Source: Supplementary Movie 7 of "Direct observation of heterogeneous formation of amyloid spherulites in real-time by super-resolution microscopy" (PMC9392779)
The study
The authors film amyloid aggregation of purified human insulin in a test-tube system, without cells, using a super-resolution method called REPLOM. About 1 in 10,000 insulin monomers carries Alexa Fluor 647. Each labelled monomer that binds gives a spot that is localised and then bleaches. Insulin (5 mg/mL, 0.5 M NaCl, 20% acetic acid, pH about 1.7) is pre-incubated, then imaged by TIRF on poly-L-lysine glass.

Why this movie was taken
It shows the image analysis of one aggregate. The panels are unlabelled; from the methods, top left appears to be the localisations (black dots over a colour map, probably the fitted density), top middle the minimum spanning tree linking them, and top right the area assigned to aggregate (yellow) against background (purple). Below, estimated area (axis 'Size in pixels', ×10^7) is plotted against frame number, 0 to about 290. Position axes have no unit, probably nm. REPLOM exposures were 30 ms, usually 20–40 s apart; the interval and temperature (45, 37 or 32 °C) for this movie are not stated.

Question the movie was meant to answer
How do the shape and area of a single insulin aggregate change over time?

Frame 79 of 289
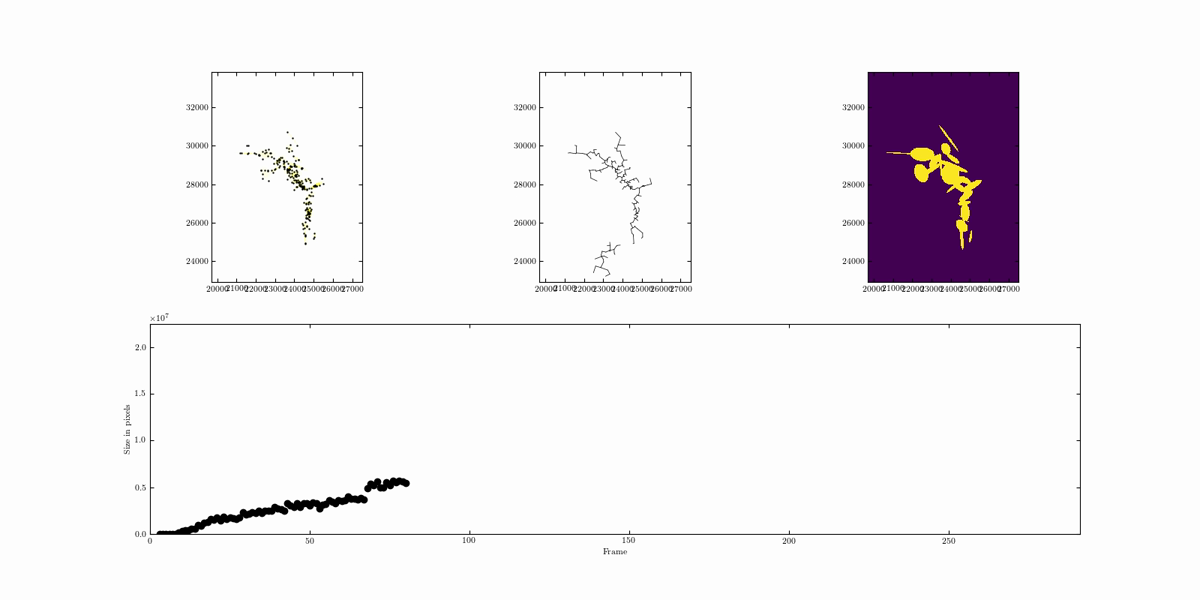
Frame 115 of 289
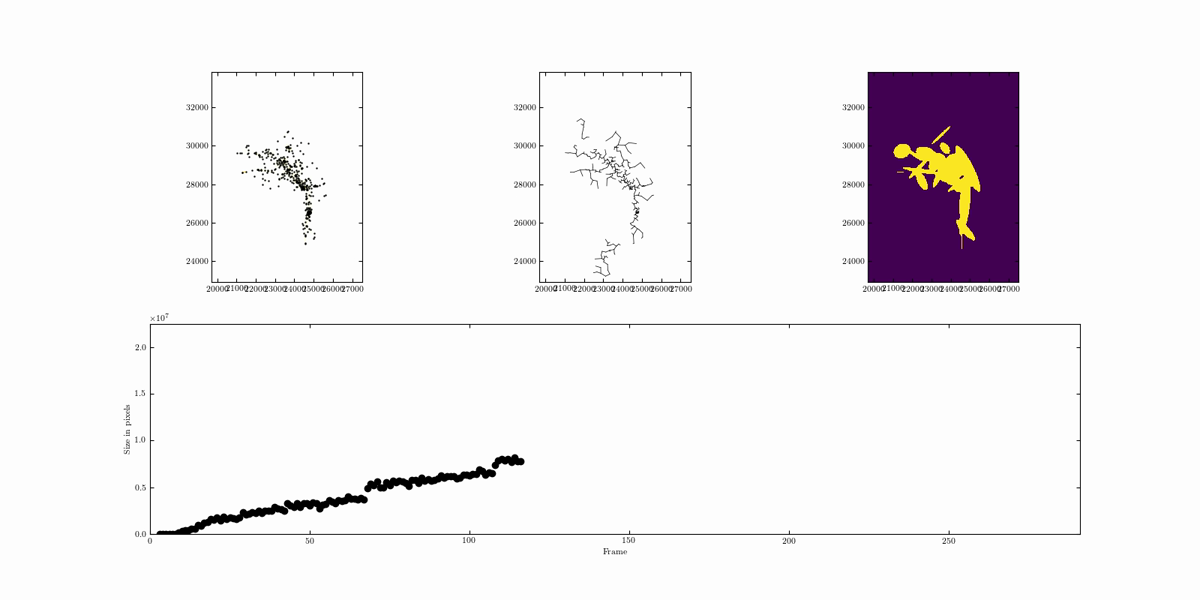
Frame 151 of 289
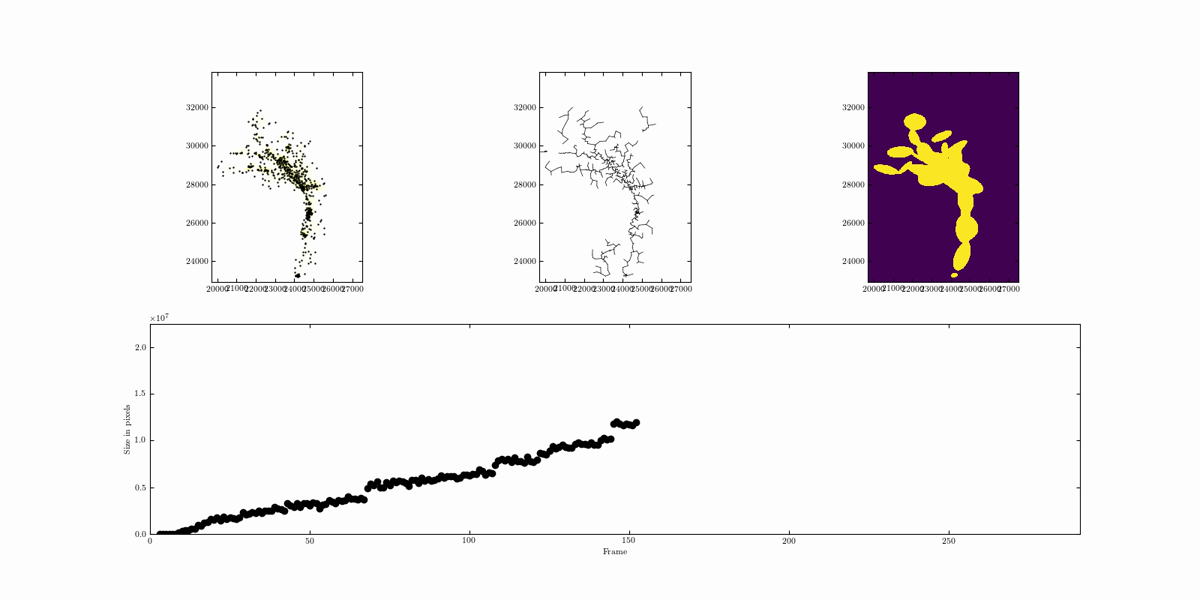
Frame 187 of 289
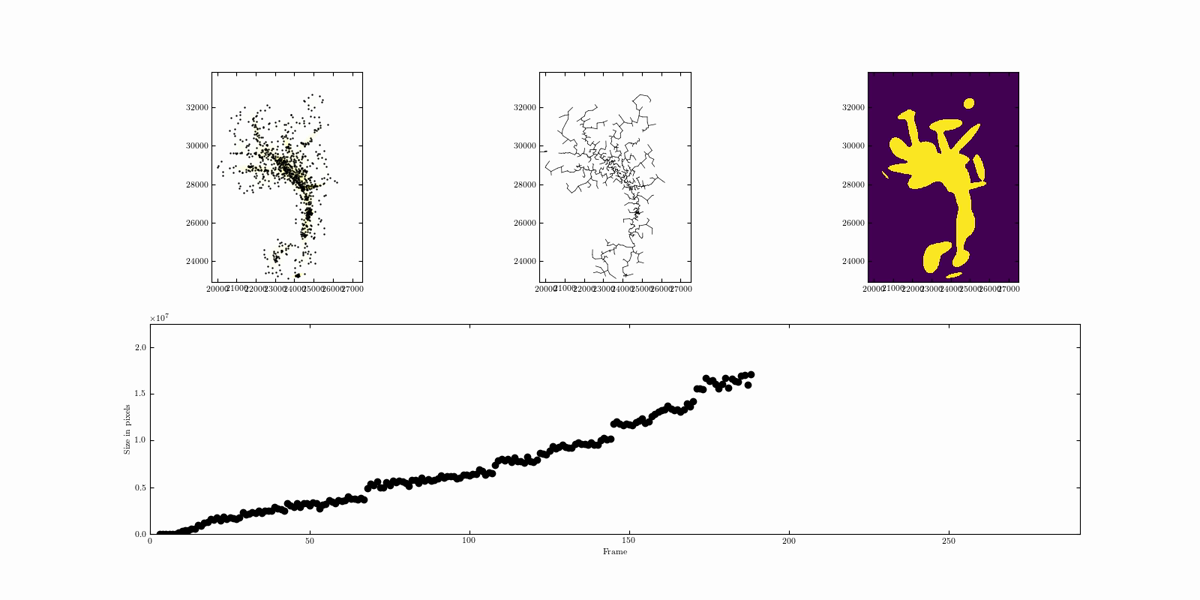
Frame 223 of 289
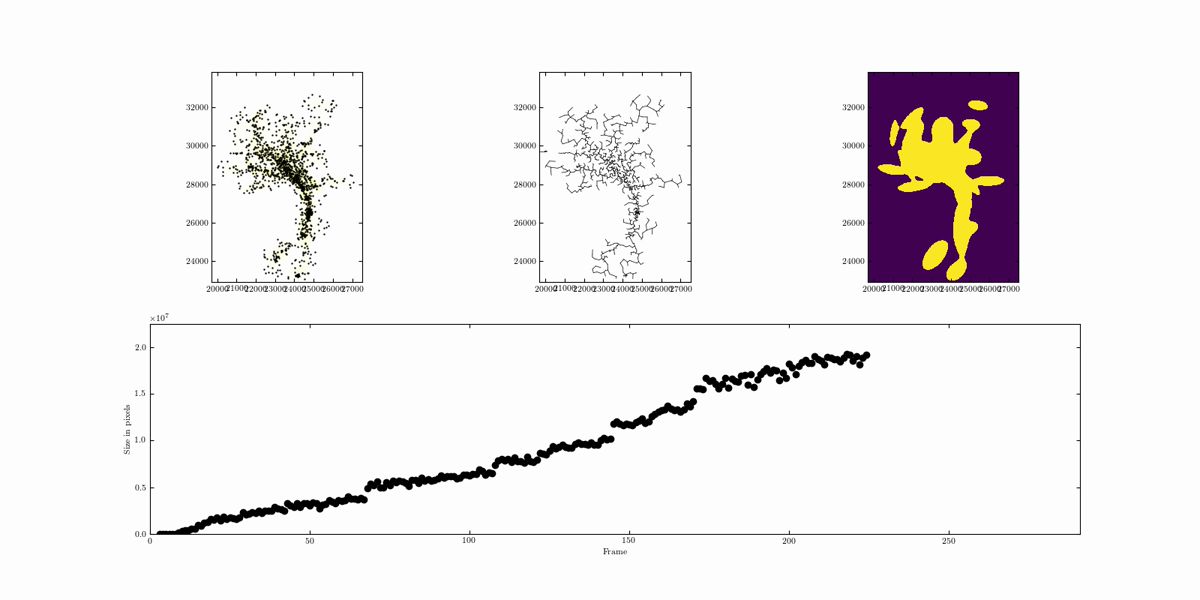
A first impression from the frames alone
Branching is confined to one end: fibril-like stem, dendritic fan. Seen: the aggregate is an elongated curved axis about 6 µm long at frame 43 (if axes are nm). After that, side arms, lobes and dense filling build up almost only at one end, while the stem stays a narrow band to frame 289. Established: insulin spherulites are commonly pictured as spheres growing evenly outward from a core, and existing amyloid can seed new fibrils. Inference: growth is anisotropic. Fibril polarity, self-reinforcing side-seeding, or a difference in height or surface attachment could set which end branches. Several separate fibrils linked by the analysis could imitate part of it.

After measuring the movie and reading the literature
Insulin aggregate fans out mainly from one half
In this one movie a growing clump of insulin first forms a rod about 5 micrometres long and then spreads into a fan mainly from one half, while the other half stays a slowly thickening stem; the authors already describe and draw this as one type of their 'anisotropic spherulite'.

Amyloid spherulites are usually pictured as balls of fibrils growing evenly from a core. The first reader saw a rod that fans out at one end and stays a stem at the other.

What could not be tested comes first. Nothing here shows why one half branches: that needs 3D imaging, fibril direction or marked nucleation events. The half-by-half measurement covers one aggregate.

In that aggregate the contrast is real. The first bound insulin appears near the middle of what becomes the axis; growth runs up-left and then down, giving a curved rod by frame 43. From then to frame 289 the upper half gains 15.3 square micrometres and the stem 1.7, from a start of about 2:1. The upper half widens 6.5-fold, the stem 2.6-fold. Random labelling is an unlikely cause, though not simulated.

'Confined to one end' goes too far. The fan arises along half the rod, the stem thickens, another arm leaves the junction, and arms below the stem gain 2.8 square micrometres. Counting these, the imbalance falls to about 3.4:1. The panel crops the lower end, but the wider supplementary image shows no second fan. The tree panel is not evidence of branching: any cloud of points gives a branched tree, and tip density is the same in fan and stem.

Other movies are mixed. One-sided fans occur in 2 of 3 anisotropic aggregates: this one (67-70% of area on one side) and Movie 3 (90-91%). Movie 9 fans at both ends (56-60%), no more lopsided than isotropic Movie 5 (56-59%). The 2 isotropic aggregates lack the nearly empty sectors of all 3 anisotropic ones. One-sidedness is one outcome, not a rule.

The source paper already makes this its main finding. It labels this movie anisotropic, shows the object in Supplementary Figure 11a, shows stems with single fans in Figures 1 and 3, and draws one-fan and two-fan routes in Figure 5b. Asymmetric forms in solution argue against a purely glass-made effect. Figure 4 and some supplementary pages were read only as captions.

The authors suggest tight packing or nucleation that differs by place, untested. Self-reinforcing early branching is my inference and only a lead; imaging in a thin layer could also add to the contrast.

Verdict: a sound but overstated observation, already in the source paper. What is left as new is one number for one aggregate.

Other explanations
1. Intrinsic fibril polarity picks the branching end, about 0.1. For: stem and fan in 2 of 3 anisotropic movies. Against: 1 of 3 (Movie 9) and Fig. 2c,d fan at both ends; here growth began near the middle and extended both ways. Fibril direction not measured.
2. Some stem branching lies above the thin TIRF layer, or the glass blocks it locally, about 0.3 as a contributor. For: 2D TIRF of a 3D object, raised in review. Against as sole cause: asymmetric forms also appear by SEM and spinning disk in solution-grown samples. Not testable in this movie.
3. Several separate fibrils joined by the analysis, about 0.15 for the lower arms, below 0.05 for the fan. For: lower pieces appear in the tree from about frame 24-30, detached from the main group. Against: the fan spreads continuously from the axis.
4. Random labelling, below 0.05. Against: 15.3 against 1.7 um2 added from a 2:1 start. No formal simulation of labelling was run.
5. Tree or mixture-model artefact: explains the dendritic look of the tree and the area jumps, not the spread of raw localisations in the SI inset.
6. Substrate depletion near the stem: the authors argue against it because asymmetric lobes exist by 2 h; not tested here.

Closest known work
Nearest, opened: PMC9392779 (source, read in passages): same object, same claim of anisotropic and one-sided growth; does not, in passages read, split area growth by half. What is left as new is only that number for one aggregate.
PMC12079458 (opened, passages): same group, REPLOM of insulin with betaine or proline; same anisotropic class with R1 and R2; no measurement by end in passages read.
PMC11789549 (not opened, search abstract): metal-organic crystals going from rods to sheaves and spherulites with secondary nucleation; different material.
PMC8187732 (not opened, abstract): Abeta fibrils with a rapidly growing end; bears on the polarity rival, but is elongation, not branching.
PMC12203585 (not opened, abstract): secondary nucleation in huntingtin amyloid by high-speed AFM; candidate mechanism in another protein.
Andersen 2009 and Krebs 2004 appear only as citations in the peer review; searches did not return either paper.

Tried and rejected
Tip density in the spanning tree as a measure of branching: fan and stem come out alike and random points also branch, so rejected; the lowest zone is contaminated by axis ticks. Directional index R and side ratio: do not separate anisotropic Movie 9 from isotropic Movie 5. Frames 5-6 are blank-panel artefacts in my area plot. The emptier hollow on the concave side in the SI inset was considered as a sign of uneven glass but not measured. Movies 4, 10 and 11 not opened (limit of five). No per-half measurement was made in Movies 3 and 9, and no labelling simulation was run; the call budget is spent.

